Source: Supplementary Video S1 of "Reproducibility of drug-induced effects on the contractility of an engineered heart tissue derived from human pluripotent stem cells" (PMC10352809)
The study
The authors make three-dimensional engineered heart tissues (EHTs) from cardiomyocytes differentiated from human pluripotent stem cells, and test how reproducible their contractility and drug responses are. Each EHT is loaded with 1.1 million cells in a fibrin-based matrix and is held between two deflectable microposts, whose deflection is used to measure force.

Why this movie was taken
It documents the morphology of an EHT made from commercial iCell Cardiomyocytes2, kept in EHT medium. No drug is mentioned. It is a single-panel, greyscale brightfield view from the video-optical EHT measuring system, with no fluorescent marker. A 1 mm scale bar is printed at lower right. The movie has 240 frames; the frame interval, tissue age and any electrical pacing are not stated for this clip, and no clock is printed.

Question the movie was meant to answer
What does the tissue look like between its supports, and what, if anything, changes in its shape or position during the recording?

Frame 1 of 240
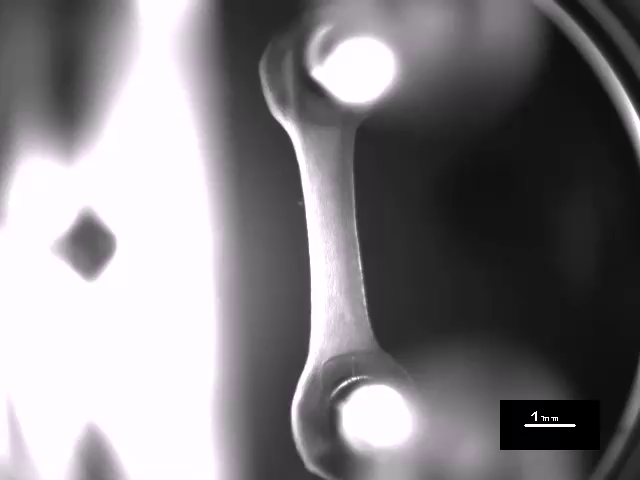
The cardiomyocytes and their fibrin matrix form a single continuous strip of muscle, slung between two flexible posts and wrapped around each in a loop. In engineered heart tissues generally, the cells pull on the fibrin after casting, squeeze out fluid and align along the line of tension between the anchors. Each action potential then admits calcium, which triggers further release from internal stores and lets myosin pull on actin. Electrically coupled cells shorten almost together, the posts bend inward, and their elastic recoil helps re-stretch the muscle as calcium is cleared. Post deflection therefore reports force, and the recording can show whether this tissue shortens and re-lengthens as a unit.

This tissue has already compacted: it narrows to a smooth waist about 1 mm wide over a span of nearly 7 mm between post centres, and broadens where it encircles each post. The shaft scatters light strongly, consistent with densely packed cells and matrix, and its faint lengthwise texture suggests alignment, though individual cells and sarcomeres are not resolved. The strip is intact and taut, with no tear or detachment in view. One frame cannot tell whether it is at rest or mid-beat, so this serves as the reference shape.

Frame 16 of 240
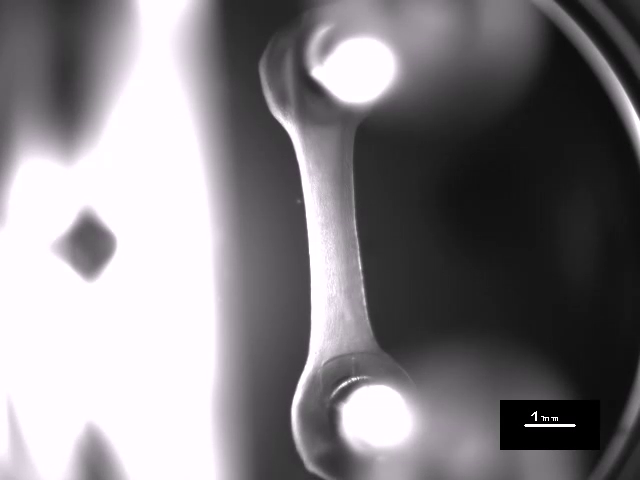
The muscle stays at constant length over these 15 frames, and no contraction occurs in any of them. Both loops hold their places on the posts to within about 0.02 mm, the waist keeps its width, and the shaft's surface texture does not move along the strip. A twitch would draw the loops inward, so any net change in pull on the posts is too small to see here.

A bright speck beside the shaft moves about 0.04 mm toward the upper post while the muscle lies still. It is probably loose in the medium, so it says nothing about uneven shortening within the strip. The cells are probably between beats, holding passive and resting tension, but without a known frame interval this pause says nothing about beating rate.

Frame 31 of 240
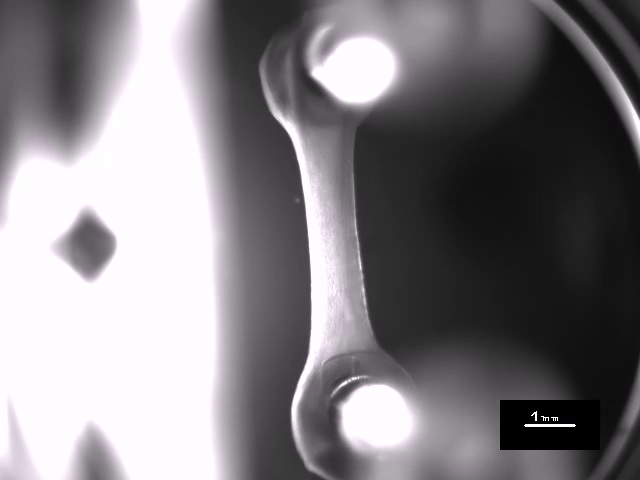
The muscle completes one whole twitch in this interval and is back at rest by frame 31. It is still at resting length at frame 19, half shortened by 21, most shortened near 23 and 24, a little over a third re-lengthened at 26 and nearly recovered at 29. The loops are drawn inward by roughly 0.8 mm in total, and the shaft thickens by about a tenth, as expected when nearly incompressible tissue shortens.

The lower loop travels about 0.48 mm and the upper about 0.32 mm. Tension is shared along the strip, so both posts should feel the same pull; the difference probably means that the loops grip their posts at different heights or that the posts differ in stiffness. In other pillar devices, bending depends on tissue height (PMC12683227). For the same reason, simultaneous movement of both ends does not by itself prove simultaneous firing, although the smooth single pull fits well-coupled cells.

The slower return probably reflects calcium being pumped back into stores and out of the cells, cross-bridges detaching, and the bent posts pulling the strip out again. The close return to the starting shape shows no lasting slip at the anchors.

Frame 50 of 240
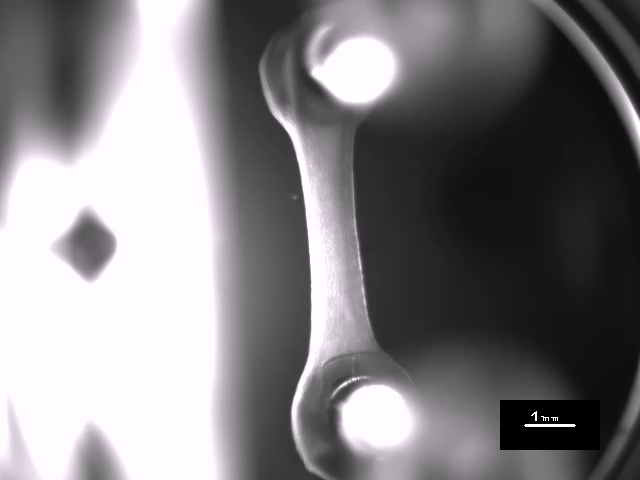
The muscle stays relaxed throughout this interval, in the diastolic pause after its twitch. Both loops hold their resting positions on the posts and the waist keeps its width in every frame. The earlier twitch took about ten frames, so another full beat would be hard to miss here. The next beat has not come by frame 50, roughly 30 frames after the last one began, so the tissue spends far longer at rest than shortened.

The cardiomyocytes are probably repolarised with low cytosolic calcium, few cross-bridges pulling, and passive tension in cells and matrix balancing the posts. No slow lengthening or creep is visible, suggesting relaxation was essentially complete by frame 31. The loose speck keeps drifting away from the shaft while the muscle lies still. Whether a pacemaker-like depolarisation or an external pulse ends the pause cannot be told.

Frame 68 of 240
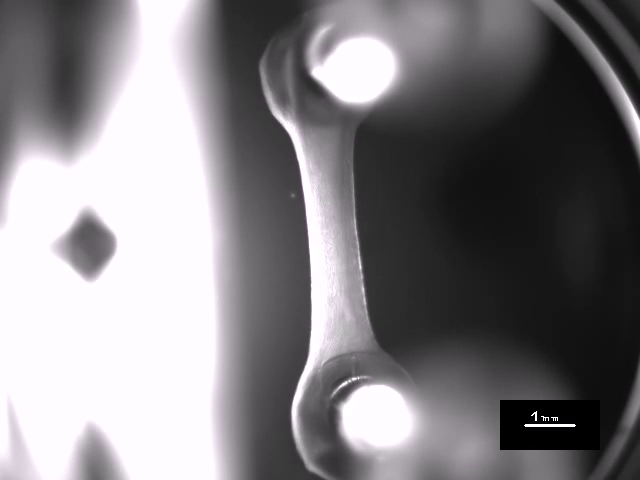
The muscle fires its second twitch and then returns to diastole. It is at resting length at frame 50, about a quarter shortened at 51, nearly at its peak by 53, most shortened at 54, still mostly shortened at 56, nearly recovered at 59 and at rest from 62 to 68. Both loops are again drawn inward, the lower by about 0.48 mm, uncovering more of its post. The size and shape match the first beat closely, suggesting that calcium release and the number of working cross-bridges are similar each time. The full return again argues against incomplete relaxation or slipping loops.

The two peaks lie between 30 and 31 frames apart, so the next is expected near frame 85 if the rhythm is regular. One interval cannot show regularity, or separate spontaneous pacemaking by the cardiomyocytes from external pacing.

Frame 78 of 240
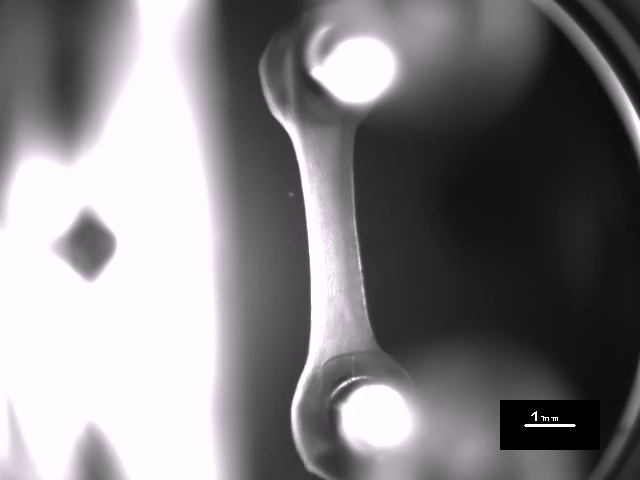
The muscle stays in diastole throughout this interval, with no extra or early beat. Both loops keep their resting positions on the posts, and the waist neither thickens nor narrows in any frame examined. The tissue has now been still since about frame 62, and the first two beats began near frames 20 and 51, so a third starting around frame 81 or 82 would still be on time.

The flat baseline suggests that no large group of cells releases calcium out of step between beats, since that would probably tug on a loop or ripple the shaft. Small local releases, or contractions confined to a few cells, would be invisible at this magnification. Resting length also matches that seen before the second twitch, so passive tension and post recoil appear to settle at the same balance after each beat. The silence fits either a slow intrinsic pacemaker or a wait for an external pulse.

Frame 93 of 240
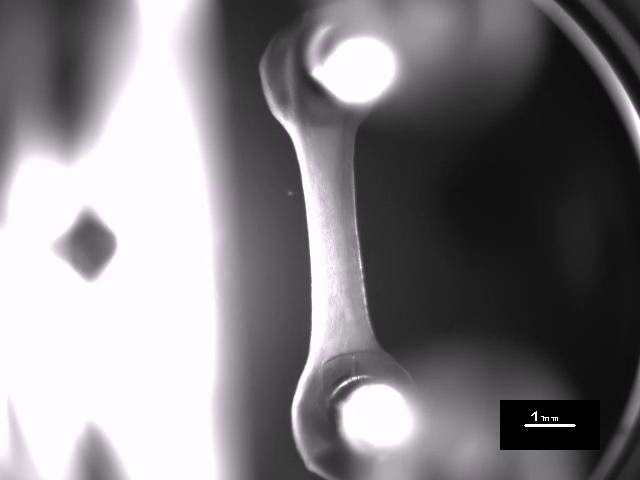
The muscle fires its third twitch on schedule, so the beat looks regular. It is still at resting length at frame 81, well into shortening by 83, most shortened near 85, roughly half re-lengthened at 88 and at rest again by 93. These stages fall 62 frames after those of the first twitch, or two cycles of about 31 frames. Such regularity fits one dominant pacemaker site or an external pulse, and still cannot separate them.

Both loops again move inward, by about 0.8 mm in total, matching the first beat. This suggests similar calcium release each time and stores refilled during the pause. Shortening takes about three or four frames and re-lengthening about seven, consistent with slower calcium removal and cross-bridge detachment.

A bright rim beside the lower post shifts with the loop and then returns, so the post itself probably bends rather than the tissue sliding along it.

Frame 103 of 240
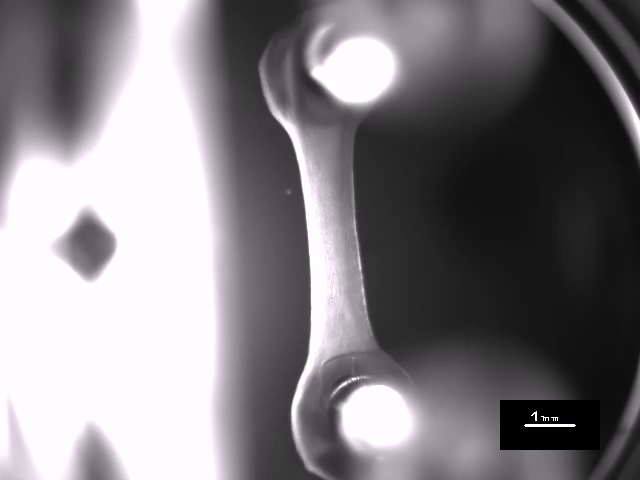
The muscle is back in diastole, and no new beat begins in any frame between 93 and 103. Both loops hold their places around the posts and the waist keeps its width. Only the shaft still settles sideways, by about 0.01 mm over the first few frames. If real, this would be the very end of the third relaxation, as the last attached cross-bridges let go and the posts finish straightening, but it is close to the noise.

The tissue shows no second, smaller contraction after the twitch. Such an aftercontraction can occur in heart muscle when overloaded calcium stores leak, so its absence suggests that stores hold their calcium well enough here, although calcium itself is not imaged. On a cycle of about 31 frames, the fourth beat should begin near frame 112 or 113, so this silence is expected and does not signal slowing.

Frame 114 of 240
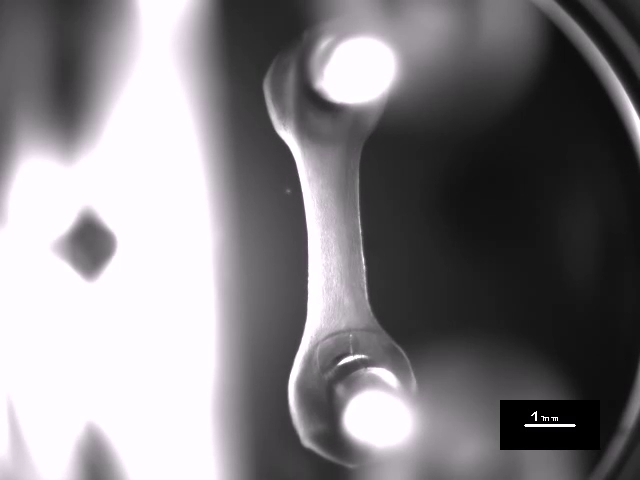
The muscle has entered its fourth twitch, slightly early: it stays at resting length through frame 110, is barely starting to shorten at 111, about 40% shortened at 112, nearly 80% at 113 and close to its peak by 114. The beat comes about 29.5 frames after the third, against 30.6 and 31.1 frames for the first two cycles. The steep rise times each beat to about a tenth of a frame, so this difference is larger than sampling error. If the frames are evenly spaced, such wander fits a spontaneous pacemaker better than a rigidly timed external pulse.

The steepest shortening, between 111 and 113, probably follows as rising calcium exposes actin sites and attached cross-bridges multiply. The loops have already moved inward by roughly 0.8 mm in total, similar to earlier beats, and the mid-shaft has thickened by about 0.1 mm, as expected if it shortens at nearly constant volume. Both ends start moving in the same frame, but shared tension would make them do so even if excitation took longer to spread.

Beside the lower post, the bright rim follows the loop almost fully while most of the disc stays put, exposing what looks like the post's flank. This strengthens the reading that the post bends rather than the tissue slipping.

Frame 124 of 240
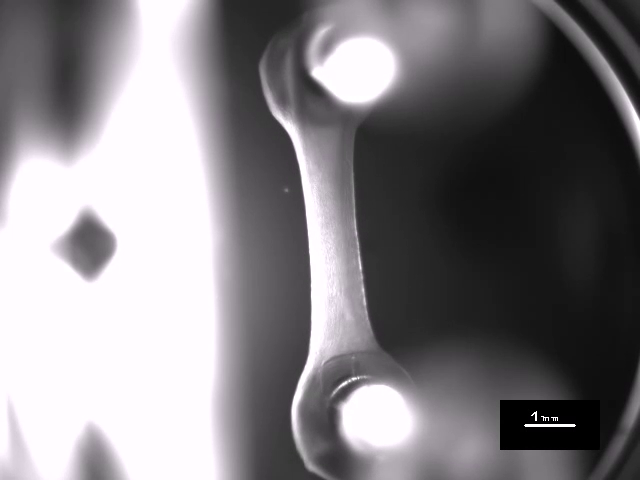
The muscle relaxes from its fourth twitch and returns to diastole. It is at its peak between 114 and 115, has given back only a little by 116, is roughly a third re-lengthened at 117, half at 118 and nearly three-quarters at 119, and is almost at rest by 121, with little change through 124. Relaxation is therefore slow at first, fast in the middle and slow at the end. The slow start probably reflects cross-bridges still holding while calcium begins to fall; isolated heart myofibrils also relax slowly and then quickly (PMC7932984). As cross-bridges detach, the stored elastic energy of the bent posts pulls the strip out quickly, and that pull fades as the posts straighten.

The lower loop moves back outward by about 0.46 mm and the upper by about 0.32 mm, and the shaft thins by about 0.1 mm, reversing the earlier thickening. The rim beside the lower post returns with its loop, again consistent with the post springing back. No aftercontraction follows within these frames. With cycles so far averaging just over 30 frames, the next twitch should begin near frame 142.

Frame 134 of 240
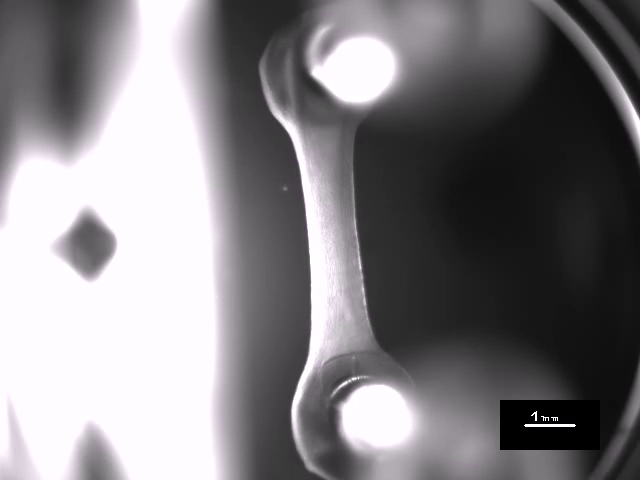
The muscle rests in diastole throughout this interval, with no early beat, local twitch or aftercontraction in any frame examined. Both loops and the rim beside the lower post hold their places, and the shaft neither narrows nor lengthens further. The fourth relaxation was therefore essentially complete by frame 124, with no slow tail large enough to see.

Most cross-bridges have probably detached and cytosolic calcium is low, leaving the posts' recoil balanced by passive tension in the cells and fibrin, plus any small resting tone. This steady baseline matters for measuring force, because each beat's developed force is read as the extra post deflection above it. The loose speck still creeps slightly toward the upper post while the tissue stays still, which again points to drift in the medium rather than muscle movement. The silence is expected on a cycle of just over 30 frames, with the fifth twitch still due near frame 142.

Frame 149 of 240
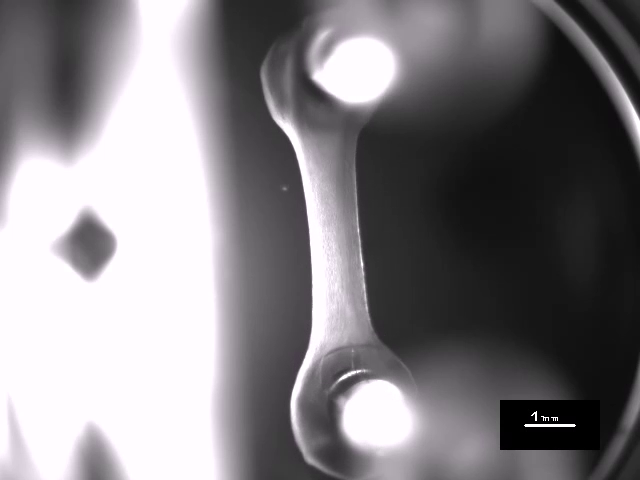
The muscle fires its fifth twitch and is partway through relaxing from it. It is still at resting length at frame 141, near peak shortening by 144 and 145 and about a quarter re-lengthened at 147. By 149 roughly two-thirds of the shortening has been given back. Relaxation again starts slowly and then speeds up, which fits cross-bridges holding force while calcium begins to fall, then letting go together as the bent posts pull the strip out.

The lower loop moves inward by about 0.48 mm at its peak, as in earlier beats, with about 0.14 mm still to return, and the upper loop also remains slightly drawn in. As the lower loop moves in, a bright crescent pulls away from the post's disc, and the gap narrows again as the loop returns, consistent with a bending post.

The steady size suggests no loss of calcium release over five beats. This beat comes about 30.3 frames after the fourth, between the longer first cycles and the short third one, so the rhythm wanders by up to about a frame and a half rather than keeping one exact period.

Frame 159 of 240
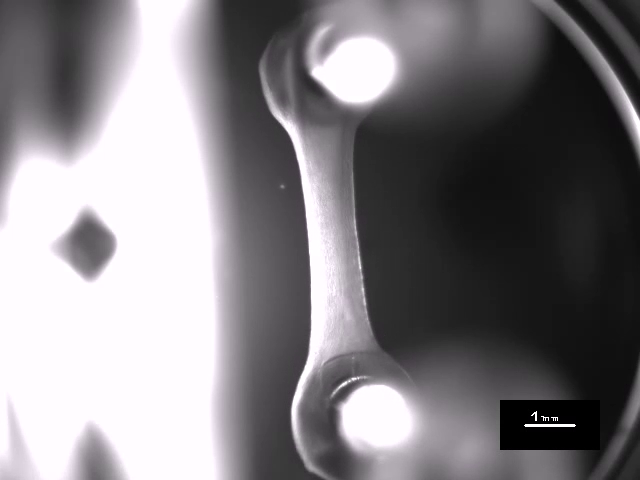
The muscle finishes relaxing from its fifth twitch and enters diastole. The lower loop recovers most of its remaining 0.14 mm by frame 151, is essentially at rest by 152, and then holds steady through 159; the upper loop also settles slightly outward. This slow end to relaxation probably reflects the last attached cross-bridges letting go while the nearly straight posts have little recoil left.

The shaft also settles sideways by about 0.03 to 0.04 mm, mostly between 150 and 152. The offset is still near its largest when most of the lengthwise shortening has gone, so it is not simply proportional to the pull on the posts. Slightly off-axis post bending may contribute, but one side of the strip letting go later than the other is also possible.

No aftercontraction or early beat appears in these frames. At the current pace, the sixth twitch should begin near frames 172 to 174.

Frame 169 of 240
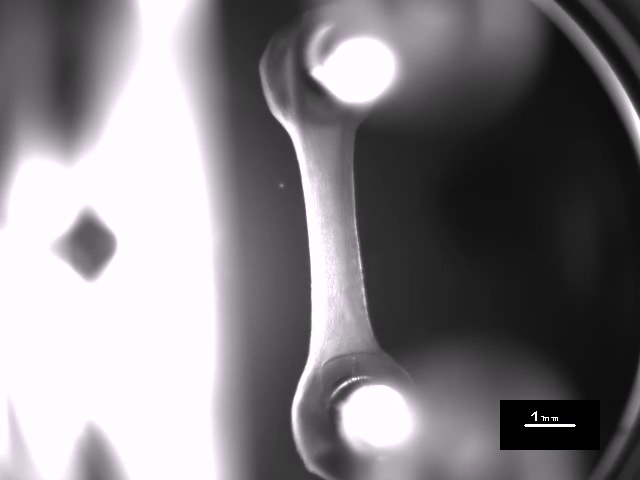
The muscle stays in diastole throughout this interval, with no early beat, aftercontraction or local twitch in any frame examined. Both loops, the crescent beside the lower post and the edges of the shaft hold their places from 159 to 169. The small sideways settling after the fifth twitch has therefore stopped, which fits the end of that relaxation better than a continuing drift of the tissue.

The cardiomyocytes have now been still since about frame 152, probably with low cytosolic calcium and stores reloaded for the next release, though neither is imaged. Slow pacemaker depolarisation could be under way in some cells without any sign here, because myosin pulls only once an action potential has raised calcium; a wait for an external pulse would look the same. The sixth twitch is not yet due, so this silence does not indicate slowing; a start near frames 172 to 174 would keep the rhythm.

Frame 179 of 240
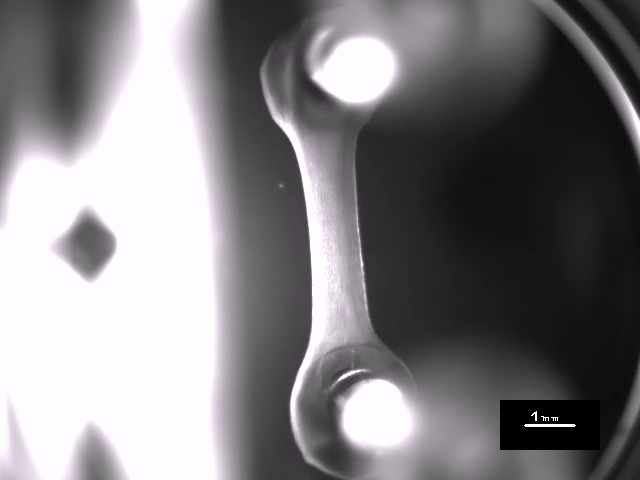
The muscle fires its sixth twitch on time and is most of the way through relaxing. It is at rest through frame 171, about a third shortened at 172, near peak from 174 to 176, about a quarter re-lengthened at 177 and about two-thirds recovered by 179. The slow start followed by a rapid release again suggests cross-bridges holding force while calcium begins to fall, then detaching as post recoil takes over.

Both loops move inward, the lower by about 0.48 mm with roughly 0.15 mm left to return, and the shaft thickens by about 0.1 mm, so contraction strength appears unchanged. The lower post's exposed flank looks alike at 172 and 179, when its loop is similarly displaced, as expected if the post bends and springs back elastically. The mid-shaft, however, is pushed sideways about twice as far at 179 (roughly 0.03 mm) as at 172, so that motion depends on whether the muscle is contracting or relaxing as well as on how hard it pulls.

This beat follows the fifth by 30.0 frames, and the overall average is now about 30.3.

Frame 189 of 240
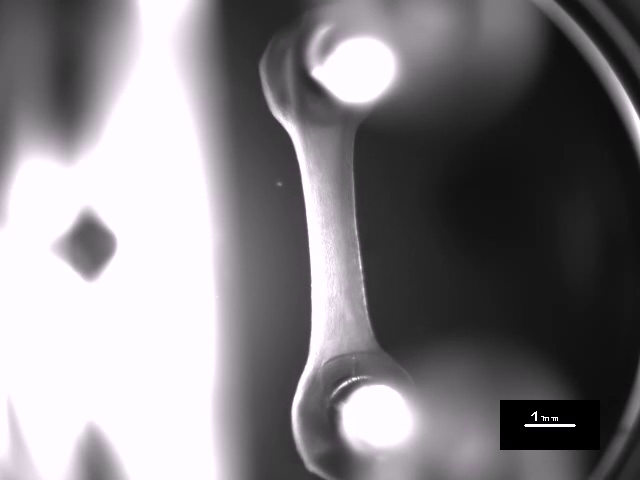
The muscle completes its sixth relaxation and returns to diastole. The lower loop recovers most of its remaining 0.15 mm or so by frame 181, is essentially at rest by 182 and then holds steady through 189. This tail falls 30 frames after the matching stage of the fifth beat, so relaxation takes about as long in both, which suggests that calcium removal and cross-bridge detachment are not slowing from beat to beat.

As the loop moves outward, the gap between the crescent and the lower post's disc narrows again, consistent with the post springing straight. The shaft also settles sideways by roughly 0.03 mm, as after earlier twitches. The repetition ties this small motion to each beat, but elastic off-axis post bending alone would not make it largest so late in relaxation; uneven release across the strip's width remains possible.

No aftercontraction or early beat appears in the frames examined. At the current pace, the seventh twitch should begin near frames 201 to 203.

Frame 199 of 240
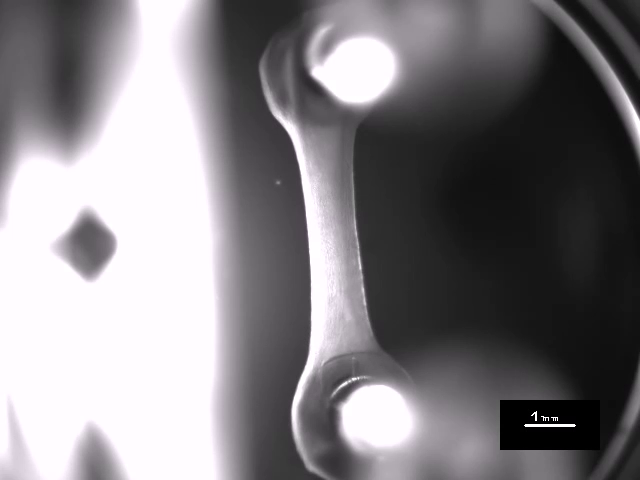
The muscle stays in diastole throughout this interval, with no early beat, aftercontraction or local twitch in any frame examined. Both loops, the crescent beside the lower post and the edges of the shaft hold their places from 189 to 199. The slight sideways settling after the sixth twitch has also stopped, as it did after the fifth, which again ties it to relaxation and not to a steady drift of the tissue.

The cardiomyocytes have now been still since about frame 182, probably with calcium held in their stores and few cross-bridges attached, so passive tension balances the posts. The only visible movement is the loose speck, still creeping a few hundredths of a millimetre through the medium beside a motionless shaft. The quiet is expected at the current pace and says nothing new about what triggers each beat; the seventh twitch is still due near frames 201 to 203.

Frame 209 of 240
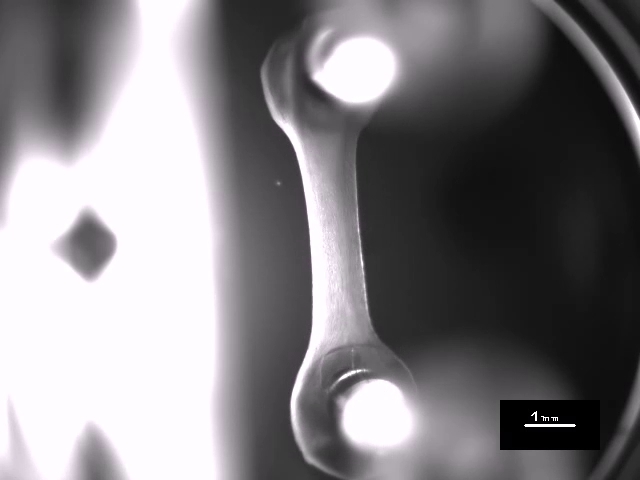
The muscle fires its seventh twitch on time and is most of the way through relaxing. It is at rest through frame 201, nearly a third shortened at 202, most shortened near 205, about a quarter re-lengthened at 207 and roughly two-thirds recovered by 209. Both loops move inward, the lower by about 0.48 mm with around 0.15 mm still to return, and the shaft again thickens, so contraction strength shows no visible decline.

The lower loop is similarly displaced at 202 and 209. If the post acts as a spring, the tissue pulls about equally hard at both moments, first as cross-bridges are recruited, then as they detach. Yet the mid-shaft sits about 0.02 mm to the side at 202 and nearly 0.04 mm at 209, so relaxation does not simply retrace contraction.

The roughly two-thirds recovered stage has recurred near frames 119, 149, 179 and 209. These 30-frame steps favour a steady recent rhythm over continuing acceleration. The eighth twitch should begin near frame 232.

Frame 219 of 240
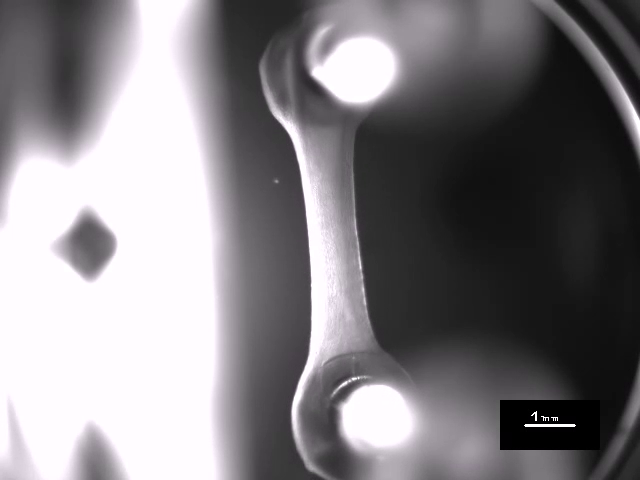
The muscle finishes its seventh relaxation and settles into diastole. The lower loop recovers nearly all of its remaining 0.15 mm by frame 211, is essentially at rest by 212 and then holds steady through 219, while the upper loop settles slightly outward. This tail comes 30 frames after the sixth beat's, so the time course of relaxation is repeating. The last cross-bridges are probably detaching as calcium returns to its stores, leaving the posts balanced by passive tension in cells and fibrin.

The shaft again shifts sideways by about 0.03 mm, mostly by 211, and then stops, as after earlier beats; its cause, off-axis bending or uneven release across the strip, remains open. The inner edge of the lower post's disc recedes by about 0.1 mm with the loop while its far edge stays put, consistent with a bent post's lit flank disappearing as it straightens. No aftercontraction or early beat follows in the frames examined, and the next twitch remains due near frame 232.

